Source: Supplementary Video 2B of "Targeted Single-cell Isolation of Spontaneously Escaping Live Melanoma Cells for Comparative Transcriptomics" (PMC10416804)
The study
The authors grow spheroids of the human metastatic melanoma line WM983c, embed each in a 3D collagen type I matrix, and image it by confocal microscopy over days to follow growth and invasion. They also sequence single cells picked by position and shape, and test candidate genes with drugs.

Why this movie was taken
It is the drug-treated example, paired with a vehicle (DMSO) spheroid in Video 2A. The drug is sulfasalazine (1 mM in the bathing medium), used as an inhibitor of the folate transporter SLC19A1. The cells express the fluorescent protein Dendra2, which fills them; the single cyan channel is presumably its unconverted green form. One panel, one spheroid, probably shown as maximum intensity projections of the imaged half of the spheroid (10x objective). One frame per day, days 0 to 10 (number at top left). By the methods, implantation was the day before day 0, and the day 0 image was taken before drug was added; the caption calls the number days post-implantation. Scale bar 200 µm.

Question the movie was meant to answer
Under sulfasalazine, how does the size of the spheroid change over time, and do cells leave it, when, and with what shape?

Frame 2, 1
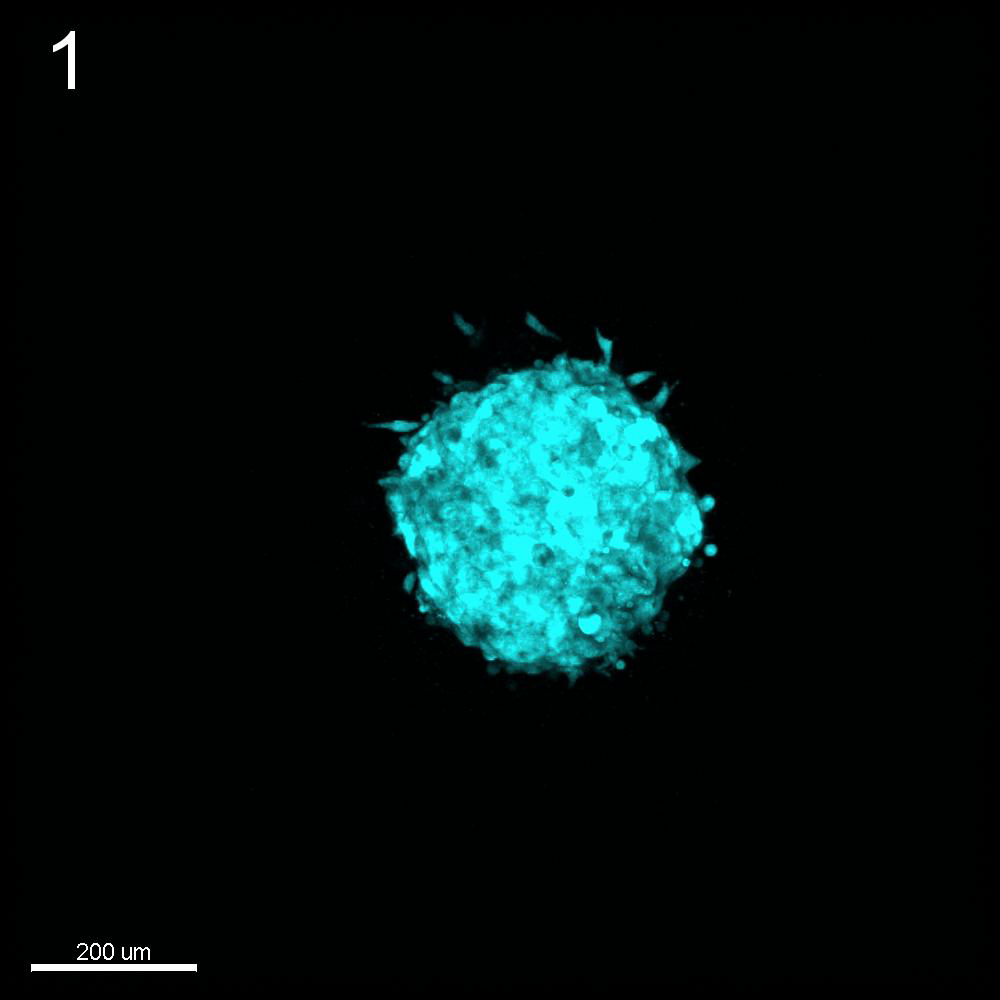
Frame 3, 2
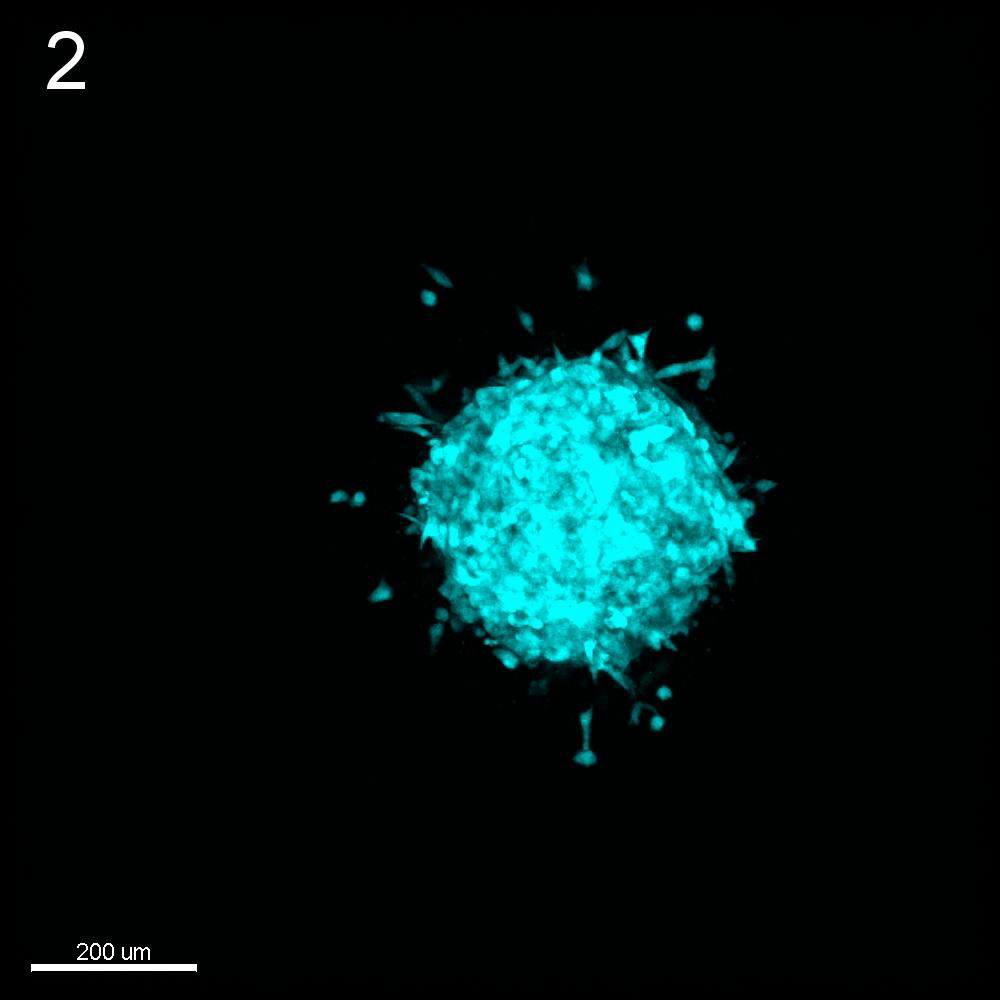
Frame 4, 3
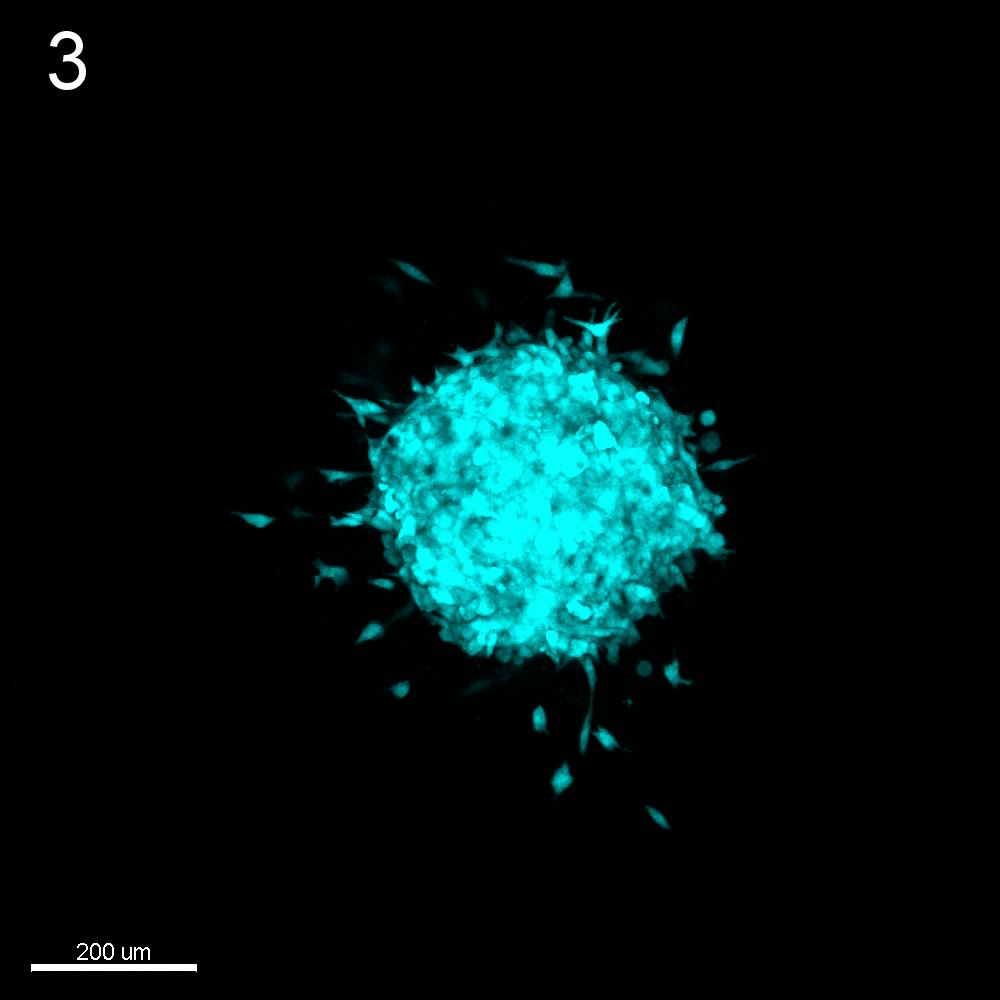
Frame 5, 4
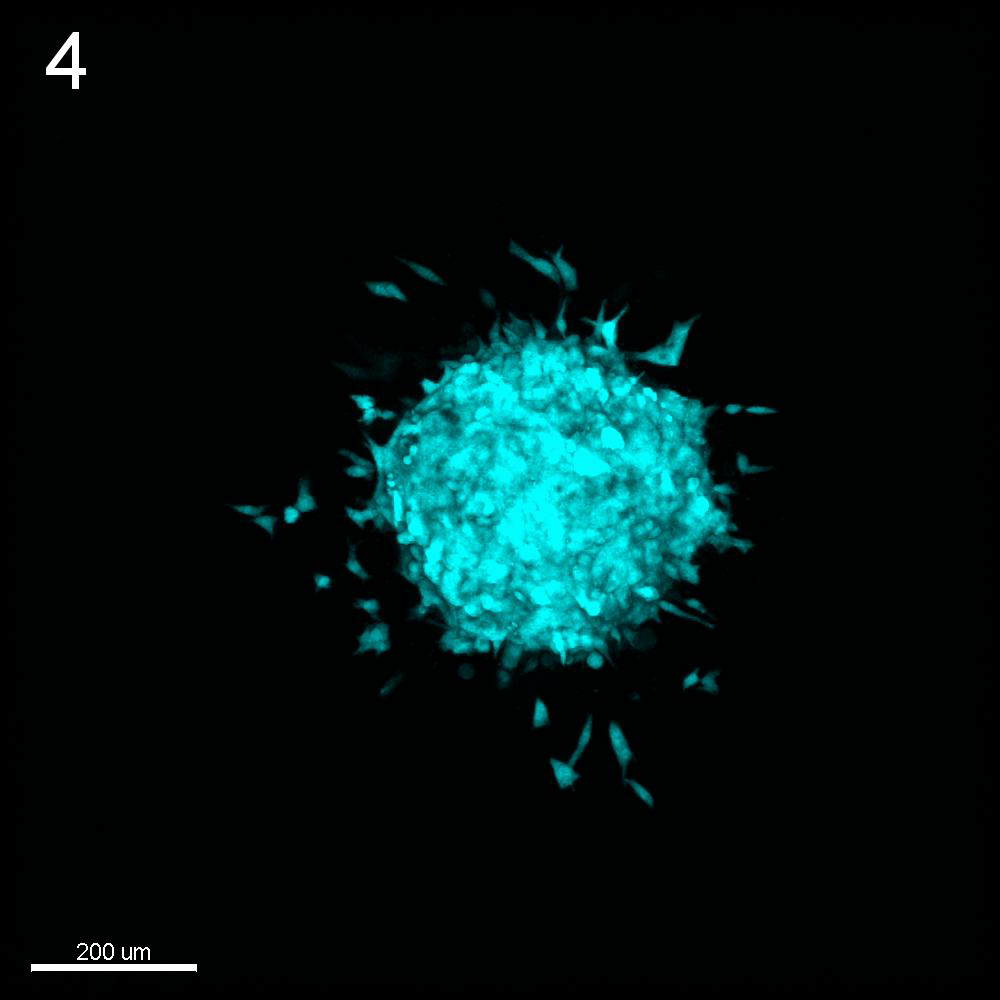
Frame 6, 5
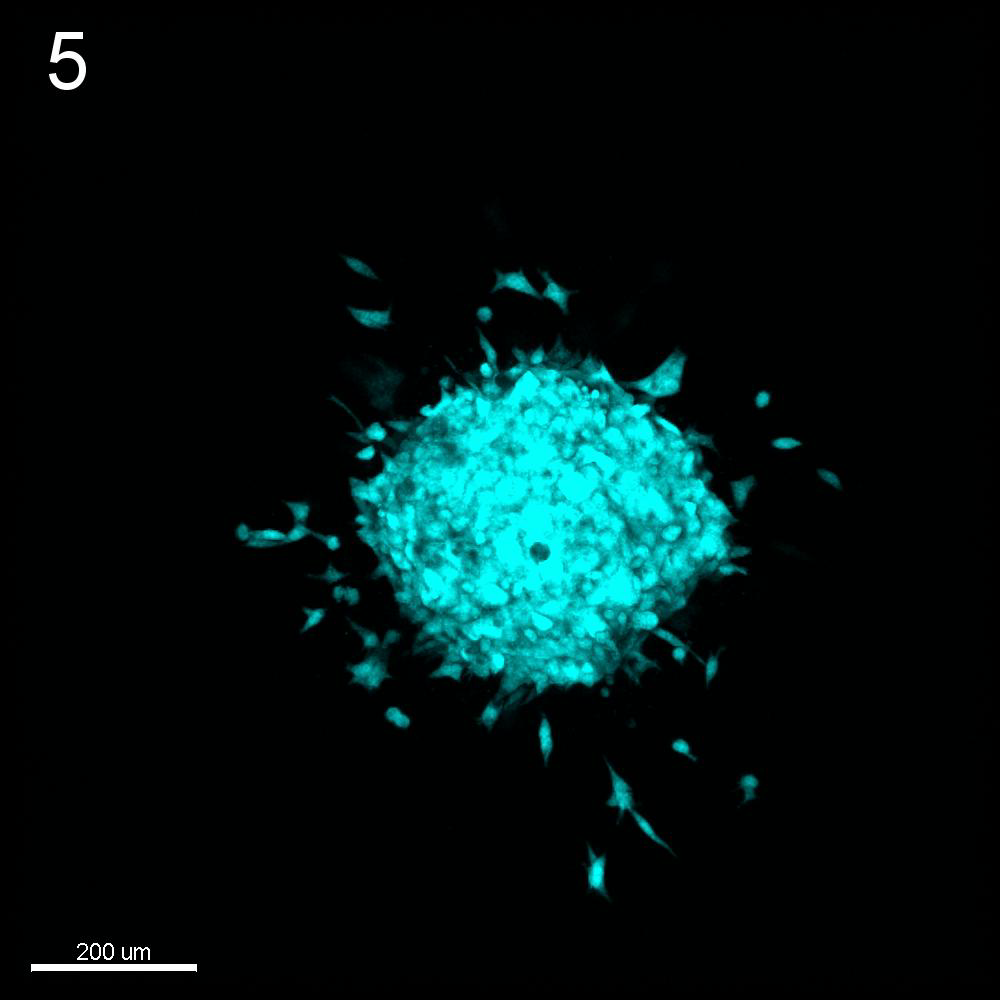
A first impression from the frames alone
Treated cells leave earlier and elongated yet end closer in: exit and persistence move in opposite directions. Seen: spindles leave by day 1 and around most of the rim by day 2, and most escapees stay elongated through day 10. The earlier comparison with Video 2A found almost no vehicle escapees by day 2, then mostly round ones, more numerous (about 44 against 25) and reaching about 460 µm. Inference: the drug condition may favour a mesenchymal mode that starts easily but travels poorly, while untreated cells move rounded and farther. A drug given to inhibit invasion could therefore hasten the first exit. Folate or cystine restriction and redox stress are candidate causes, and the movie separates none of them. There is one spheroid per arm.

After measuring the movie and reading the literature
Drugged melanoma cells leave early, stretched, not slower
In the one sulfasalazine-treated melanoma ball filmed, cells leave days earlier than in the untreated ball and about half are stretched, as the authors already report, but the idea that they then travel poorly rests on one side of one untreated ball and is not borne out by the authors' pooled distances.

The test that the 'poor travel' claim needs most, distance distributions from replicate spheroids with continuous tracking, cannot be run from these movies, and the tests that could be run went against it.

The SSZ spheroid starts to shed cells early. On day 1 it has eight attached protrusions against none in vehicle 2A; on day 2, 12 detached objects against 3, with the same sign at three thresholds. On day 1 itself the detached counts are tiny and tie at one threshold. Escapees are longer from day 4: 16 of 24 are elongated against 3 of 12, and 14 of 26 against 12 of 48 on day 10. Detached cells on day 2 are not more elongated, so the earliest spindles are largely still attached, and 'most stay elongated' should read 'about half'. Vehicle 1A also sheds late and mainly round. There is one SSZ spheroid, so nothing here generalises without the paper's replicates.

Those replicates already report the main point. Figure 6 plots more escape from day 2, converging by days 9-10, and lower sphericity; the text calls SSZ an inducer of escape and of a switch to mesenchymal migration.

The second half, that treated cells end closer in, is fragile. On day 10, 18 of 48 vehicle objects lie beyond 200 µm against 3 of 26, but 11 of the 18 sit in one quadrant. Without that quadrant the medians are 113 and 129 µm (p = 0.45), and with it the p value runs from 0.0019 to 0.24 with threshold. Days 3-8 show no significant difference, and on day 2 SSZ is farther at one threshold. The paper's pooled means, about 75 against 85 µm on day 10 and equal mid-course, are read by the authors as unaltered speed. In favour of a real loss, far cells remain fewer outside the quadrant (3 of 23 against 7 of 20) and the SSZ front holds at 223-231 µm from day 5. I give that 0.1.

Cause is untested. Folate deficiency can slow growth while raising invasion and other inhibitors elongate melanoma cells in collagen, but SSZ also blocks xCT and NF-kB (established pharmacology) and reduces invasion elsewhere. SLC19A1 staining does not test the target. Day 7 is a repeated frame in both movies. Verdict: early elongated escape is real and already in the source paper; the exit-versus-persistence contrast is not supported.

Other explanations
1. Real late loss of travel under SSZ. For: front fixed at 223-231 µm; 3 of 26 vs 18 of 48 beyond 200 µm; small vehicle lead in S9C on days 8-10; outside the upper-right quadrant far cells are still 3 of 23 vs 7 of 20. Against: threshold-dependent p, no median difference without that quadrant (p 0.11-0.45), nearly equal pooled means, no difference on days 3-8, vehicle 1A not farther on day 6. Probability 0.15. Missing: distance distributions per spheroid and hourly tracking; cannot be run here.
2. Local direction effect (gel or nearby boundary) in vehicle 2A. For: 11 of 18 far and 28 of 48 of all vehicle objects in one quadrant. Against: 7 of 18 lie elsewhere. Likely contributor, 0.6. Gel not imaged.
3. Escape pulse that ends (drug decay or adaptation; authors' discussion). Explains the plateau in counts; sustained elongation argues against simple decay. 0.5.
4. Target: SLC19A1/folate, xCT/cystine and redox, or NF-kB (established SSZ pharmacology; NF-kB is named in the amoeboid network in PMC8002814). SLC19A1 is higher in escaped than leaving cells (Fig. S3D), but that does not test the drug's target. Undecided.
5. Imaging artefact. Counts on day 2 and shape from day 4 keep their sign at three thresholds and no object touches the border. Below 0.05 for these; the day 10 distance p value is threshold dependent.

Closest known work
Nearest: PMC10416804 (source, opened), same movies, same earlier exit and elongation with replicates; it reports no change in speed. What is left as new is only the unproven far-tail difference in the example pair.
PMC5078091 (opened): folate-deficient culture slows proliferation and raises motility and invasion with EMT markers and ROS in liver cancer lines; other cells, deprivation not drug.
PMC8002814 (opened): p38-inhibitor compounds turn rounded A375M2 melanoma cells elongated in collagen; same shape switch, other drugs, no spheroid exit.
PMC8184680 (opened): SSZ reduces Transwell migration and invasion in gastric cancer lines; opposite sign, different assay.
PMC5620187 (abstract only): SSZ alone slightly inhibits motility of melanoma and sarcoma cells.
PMC5896924 (abstract only): SSZ lowers glutathione in B16F10 melanoma.

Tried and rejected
Could not be run: replicate spheroids, a second SLC19A1 or xCT inhibitor, rescue, continuous tracking. Reduced travel as a general SSZ effect: leave-one-quadrant-out and three thresholds remove or weaken it. Elongation of detached cells already on day 2: not found in this movie. Slower steps: no clear difference, weak test. Field-edge truncation: no object touches the border. Day 7 excluded as a duplicate. A check returned nothing; outputs of checks were cut short, the latter rerun as a check. Searches for SSZ- or SLC19A1-driven elongated invasion outside the source found none.

